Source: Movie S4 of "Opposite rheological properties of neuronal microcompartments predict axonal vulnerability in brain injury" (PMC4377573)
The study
The authors grow single primary rat cortical neurons (from day-18 embryos, used on day 4 or 5 of culture) on 10 µm wide laminin lines, so that each takes a bipolar shape. They pull on the cell body (soma) or a neurite with magnetic tweezers, through 4.5 µm superparamagnetic beads coated with fibronectin, and measure how each compartment deforms under constant force (a creep experiment).

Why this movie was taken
It follows the nucleus during a typical creep experiment on the soma, with a constant force pulse applied through a bead bound to the cell body. No drug treatment is mentioned. It is a single greyscale fluorescence panel; the bright signal is Hoechst, a DNA dye marking the nucleus, whose intensity the authors use as a readout of chromatin condensation. The bead is not labelled in the frames. The file has 241 frames of 272 by 170 pixels; no clock or scale bar is visible, and the frame interval, the moments when force is on or off and the pulling direction are not stated for this movie.

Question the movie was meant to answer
Does the nucleus, in its shape, position or Hoechst intensity, change when the soma is pulled, and if so where and when?

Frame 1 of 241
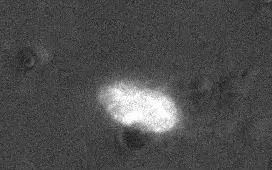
The neuron's nucleus is an elongated oval inside the soma, and Hoechst bound to its DNA is almost all we can see; cytoplasm, membrane and neurites are unlabelled. In a neuron this young, the nucleus typically fills most of the soma, its stiffness set by chromatin and the lamina. Actin, microtubules and intermediate filaments surround it and couple to it through LINC complexes in the envelope. The fibronectin bead probably grips integrins at the surface, so a pull on it should load the cortex first and reach the nucleus only as far as this network transmits it. The experiment asks whether the nucleus then shifts, deforms or changes its chromatin compaction, which Hoechst intensity would report.

At this moment the nucleus is intact, about twice as long as wide, possibly stretched along the adhesive line, which is not visible. Its margin is shallowly indented beside a dark round body, probably the bead, and Hoechst is brightest next to that notch. Chromatin may be denser there, but thicker nucleus or bead optics could also explain it, and near-saturated signal hides finer differences. Whether force is already on is unknown, so the notch cannot yet be called a response to pulling; this frame serves as the reference.

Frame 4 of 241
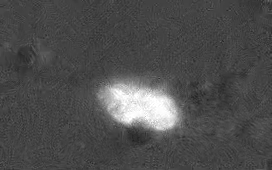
The pull on the soma has probably begun, and the nucleus both yields beside the probable bead and starts to follow it. For the first three frames both hold still; then, in a single frame step, the bead jumps toward the nucleus by about a sixth of its diameter, roughly 0.7 µm if it is the 4.5 µm bead, and the shallow notch becomes a deeper, sharper cleft. In the same step the whole nuclear outline, opposite margin included, moves the same way by about 0.2 µm, so part of the load already reaches the nucleus. In other animal cells, forces on surface integrins are known to travel through the cytoskeleton to the nucleus (PMC5578935). A step this abrupt suits an elastic response: cortex, cytoplasm and their links to the envelope would pass the load on at once, with slower viscous creep expected to follow.

Most of the bead's motion is not shared by the nucleus, so the tissue between them deforms or the bead slides over the nucleus and shadows its edge, which would mimic a deeper notch. Chromatin condensation cannot yet be inferred: the smoother Hoechst texture reflects video compression, and the signal is near saturation.

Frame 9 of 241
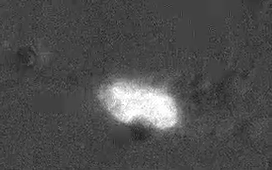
After the abrupt first step the soma keeps yielding, fast but already slowing, so the load is probably still on. Over these five frames the probable bead travels about as far again as it did in the jump, another sixth of its diameter, both toward the nucleus and toward the brighter pole, and the cleft deepens and slopes on that side. A fast yield followed by decelerating motion fits viscoelastic creep: the cytoskeletal network takes up load elastically, then its crosslinks slip and cytosol redistributes, though which element relaxes here is a guess.

The nucleus is being carried along. Its opposite margin and both poles move with the bead across the nuclear short axis, reaching about 0.5 µm from the starting position, while its length does not change. The cytoskeleton therefore drags the nucleus but by much less than the bead, so adhesions and surrounding cytoplasm probably hold it back. A bead sliding along the surface and shadowing the edge would also widen the cleft. Hoechst in the uncovered nucleus is at most slightly brighter than before the pull, too little to claim chromatin condensation.

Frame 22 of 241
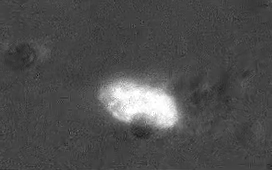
The soma keeps creeping under load, and the nucleus drifts with it. Without a jump, the probable bead moves a further seventh of its diameter or so toward the nucleus and toward its brighter pole, while the cleft widens into a rounded bay that roughly follows the bead's outline. Over the same frames the nucleus, with its poles and opposite margin, moves another quarter of a micrometre in the bead's direction. This slow phase is what viscoelastic creep would produce, probably as cytoskeletal crosslinks rearrange. The flank toward the brighter pole retreats more than the opposite margin, so some local indentation probably adds to the bulk shift.

The inside of the bay is grey rather than as dark as the bead's centre, so some Hoechst light still comes from there. The bead may therefore partly overlie the nucleus and shade it, and the cleft's apparent depth probably overstates the true indentation. Away from the bay, Hoechst in the middle and brighter half is now about 3% above its level before the pull, and its near-saturated area has roughly doubled. That could be modest chromatin compaction, but a change of focus or nuclear tilt would do the same, and saturation hides the real size.

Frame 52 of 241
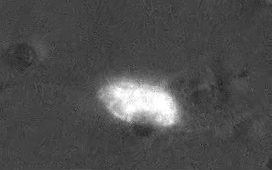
The neuron keeps creeping under what is probably still a sustained load, but more slowly: over thirty frames the probable bead advances only about a tenth of its diameter further toward the nucleus, with no jump and no recoil. The whole nucleus follows by about a further quarter of a micrometre, its opposite margin and poles moving the same way, so it now sits roughly 1 µm from where it began. The margin toward the brighter pole retreats further than the opposite margin does. The load is therefore probably spreading through the cytoskeleton to carry the nucleus as a body, with some added indentation of this flank.

The bay becomes broader and shallow-sided, and its floor stays grey, so Hoechst light still comes from beneath it. At the same time the dark part of the bead outside the nucleus shrinks and pales. This strengthens the reading that the bead is moving over the nucleus and shading it, perhaps with some defocus, so true indentation is smaller than it looks. The earlier brightening of Hoechst in the middle of the nucleus is largely kept but no longer grows, and the dimmer pole begins to fade; bleaching or tilt could contribute, so condensation remains unproven.

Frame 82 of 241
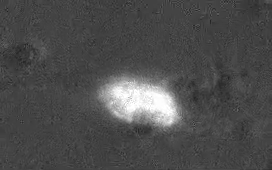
The soma is still creeping, but so slowly that bead and nucleus approach a plateau, with no recoil to suggest that the load has been released. The probable bead edges a little further over the nucleus, by less than a tenth of its diameter and without a jump. The nucleus follows by about 0.2 µm, with its opposite margin and the poles moving slightly in the same direction. The grey bay reaches slightly deeper and spreads toward the brighter pole, while the dark part outside the nucleus shrinks and pales.

The bead has by now moved over twice as far as the nucleus, so much of its travel is a sliding or rolling over the nucleus, or shear of the cortex and cytoplasm between them, and bead shading of Hoechst exaggerates the bay. The nucleus keeps its length, which chromatin and lamina probably help to preserve, although some downward or sideways compression cannot be seen in this projection. Hoechst is now fading slowly, most toward the dimmer pole, without any step. Bleaching is the simplest reason, and the residual brightness of the middle is not enough to show chromatin condensation.

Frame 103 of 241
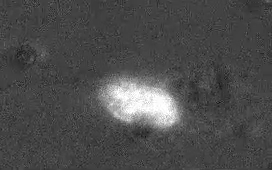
The pull has probably just been released, and the soma recoils with the nucleus in tow. Until frame 99 the neuron holds its deformation, creeping only slightly; the return begins in the next frame. By frame 103 the probable bead has sprung back from the nucleus by about a sixth of its diameter, and the whole nucleus, with its poles and opposite margin, has moved back by about 0.4 µm, a third of the shift it had built up. Faint structures elsewhere near the neuron do not share this jump, so it is not a movement of the field. Such an abrupt return after a long plateau suggests that the cortex and cytoskeleton had stored elastic energy and remain mechanically linked to the nucleus. The larger part of the deformation has yet to recover, as expected where viscous elements also yielded.

The bead's dark part reappears outside the margin and the grey bay shrinks to a shallower notch. Uncovering of shaded chromatin explains the regained Hoechst on that flank at least as well as the envelope springing back, so it is not evidence of condensation. The nucleus does not visibly change length.

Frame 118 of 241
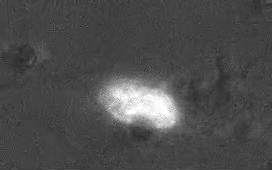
After its fast recoil, the soma goes on relaxing more slowly, and this second phase returns about as much as the first. The probable bead backs away from the nucleus by roughly another sixth to fifth of its diameter, fastest in the first several frames and then decelerating, and its dark part outside the margin broadens. The nucleus moves back with it by about 0.3 µm, so bead and nucleus have now each recovered about half of what they moved. With no jump in either direction, the load probably stays off. A quick elastic return followed by a long decelerating tail fits viscoelastic recovery: the remaining strain would relax as cytoskeletal crosslinks rearrange and cytosol flows back, though the frames cannot show which element sets the pace.

The nucleus keeps its length, and the notch persists with a grey floor, so some shading of Hoechst by the bead probably remains. The middle and brighter half dim somewhat faster than during the late pull, while the dimmer pole holds nearly steady. Relaxing chromatin or a nucleus tilting back could explain this, on top of bleaching. The crisper notch edge at the end is compression, not further indentation.

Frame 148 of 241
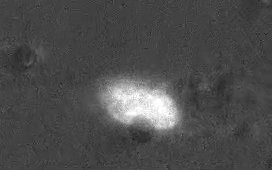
The soma is still recovering, though ever more slowly. With the load probably off, the probable bead withdraws from the nucleus by a further seventh of its diameter without a jump, and the nucleus drifts back by nearly 0.2 µm. About two-thirds of the displacement of both has now been undone. Strain still held in the cortex and cytoskeleton therefore relaxes over tens of frames, as viscous elements would, and part of it may have become lasting through crosslink rearrangement.

The nucleus keeps its length apart from a slight apparent loss at the dimmer, fading pole, and the notch persists. Its grey floor now looks like a rounded cap continuing the dark part of the bead outside the margin, which favours a bead partly overlying and shading the nucleus, although a real shallow indentation may lie beneath it. Because a notch was present in the first frame, it need not all be residual deformation. Hoechst fades steadily across the nucleus, as bleaching or slow defocus would cause, so it gives no clear sign of chromatin decondensation after release.

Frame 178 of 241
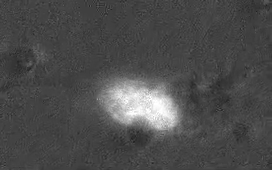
The soma is near the end of its recovery, but a slow tail is still visible at the bead. Without a jump, the probable bead moves away from the nucleus by a little under a tenth of its diameter and shifts by a similar amount back toward the dimmer pole, so the load is probably still off and the cortex is still relaxing. The nucleus itself now moves by less than 0.1 µm, within the noise, and its length changes little.

The notch persists with a soft grey floor, so it is now more likely a stable feature of this neuron, probably the bead shading a margin that may be slightly indented, with some strain still relaxing. Lasting cytoskeletal rearrangement could also hold it there.

Hoechst has become a few per cent dimmer everywhere, a little more toward the dimmer pole, and the nuclear edge is softer. The fall is gradual and spread over the whole nucleus, so bleaching and slight defocus explain it better than chromatin decondensation.

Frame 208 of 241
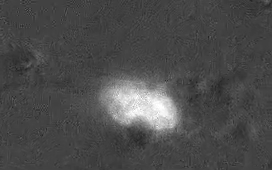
The soma and nucleus are now close to rest, with no sign that the load has returned: the probable bead and the nucleus move outward by no more than about 0.1 µm, without a jump, and nuclear length and the opposite margin hold nearly still. The cortex and cytoskeleton therefore seem to approach mechanical balance, with any remaining relaxation too slow to resolve. The notch keeps its rounded, grey-floored form, and its small changes in depth come and go between neighbouring frames. This further supports a stable feature, probably bead shading over a slightly indented margin, although permanent rearrangement around the bead remains possible.

Hoechst stays brightest toward the same pole and beside the notch, but the whole nucleus goes on fading by 2–3%, slightly faster in the dimmer half. A fade this steady and general suits bleaching or slow defocus, so chromatin shows no delayed condensation or decondensation that can be told apart from these effects.

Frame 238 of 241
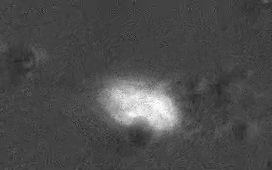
The soma and nucleus stay at rest to this point, with no second pull and no resolvable late recovery. The probable bead wavers slightly, and the nucleus holds its place. The nuclear edge looks softer, which slight defocus would explain without any swelling. The bead's rounded outline now runs more clearly into the grey floor of the notch, which again favours shading over a deep indentation.

Over the whole movie, bead and nucleus responded together: a fast step, slowing creep, an abrupt partial return and a long decelerating tail, as expected of a viscoelastic cortex and cytoskeleton. The nucleus was carried over 1 µm in the bead's direction and came most of the way back, without visibly lengthening, so the load reached it while chromatin and lamina probably kept its overall shape. It moved much less than the bead, which suggests that cytoplasm and cortex sheared between them.

Hoechst has faded steadily, by about 10% overall, after a small brightening of the middle and brighter half early in the pull. Bleaching fits the fade; modest chromatin condensation during the pull is possible but, with near-saturated signal and possible tilt, not shown.

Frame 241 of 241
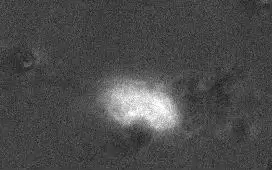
The soma and nucleus do not visibly change in these last frames, so the neuron ends the recording at rest, with no sign of a second pull. The probable bead, the notch and both nuclear poles hold their places to within about a pixel, as expected if the cortex and cytoskeleton have come to mechanical balance.

Hoechst turns grainier, and the nuclear edge and bead outline become less distinct, but the empty background changes in the same way. This is image noise that compression had been smoothing away, not chromatin reorganising. The brightest chromatin signal stays beside the notch and toward the same pole, so there is still no evidence of late condensation or decondensation. Whether the persistent notch is bead shading, a shallow indentation or both remains unresolved.

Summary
The fibronectin bead probably loads the soma's cortex through integrins, and the cytoskeleton passes part of that load to the nucleus. At frame 4 the probable bead jumps toward the nucleus by about a sixth of its diameter, and the nucleus starts to follow. It travels about as far again by frame 9, and slower creep then runs to frame 99, nearly a plateau from about frame 82. By then the bead has moved roughly three-quarters of its diameter, partly over the nucleus, and the nucleus a little over 1 µm in the same direction. From frame 100 both recoil abruptly, probably because the force ended: about a quarter to a third of the displacement returns by frame 103, half by frame 118 and two-thirds by frame 148. The tail fades by about frame 208, and the soma then rests to frame 241. A step, creep and partial elastic return describe a viscoelastic cell body.

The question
Mostly answered for position and shape, not for chromatin. Position changes: the whole nucleus, far margin included, shifts across its short axis during the pull and regains about four-fifths of that shift afterwards. The sudden return at frames 100–103 is absent from faint structures elsewhere, so field drift does not explain it. Nuclear length does not visibly change. Shape changes locally: the notch deepens and broadens beside the bead and stays a little deeper at the end. Bead shading exaggerates this, but the flank toward the brighter pole retreats more than the far margin, which suggests some real indentation.

Hoechst changes slightly. From frame 4 the middle and brighter half rise by about 3% by frames 14–31, and the near-saturated area of the uncovered nucleus more than doubles; both decline later in the pull and faster just after release, over a slow general fade of about 10%. Condensation is possible, but tilt, focus and saturation leave it untested. Force times are inferred from the motion.

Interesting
1. The nucleus travels with the bead but less than half as far. The bead may slide over it while the cortex shears, or the cytoskeleton may couple them elastically. Confidence is high for the shared motion, low for the link. LINC disruption and actin or microtubule drugs, with fixed fiducial marks, would test it. A round dark body well away from the soma moves the same way during the load and returns; if it is another magnetic bead, it cannot serve as a fixed mark.

2. Recovery is slow and not quite complete, and the bead ends slightly displaced toward the brighter pole. Crosslinks or bead adhesions may have remodelled, leaving plastic strain, or the bead may have rolled. Confidence is moderate for the offset, low for its cause, since the focus also drifts. Longer recovery, repeated pulses, several pulling directions and 3D imaging would separate these.

3. Hoechst brightens in the middle and brighter half early in the pull while the dimmer pole later fades. The nucleus may tilt, or its chromatin may compact under load; in stem cells, dynamic loading is known to raise chromatin condensation (PMC4655352). Confidence in a chromatin cause is low. Unloaded controls, unsaturated z-stacks and a histone reporter would test it.

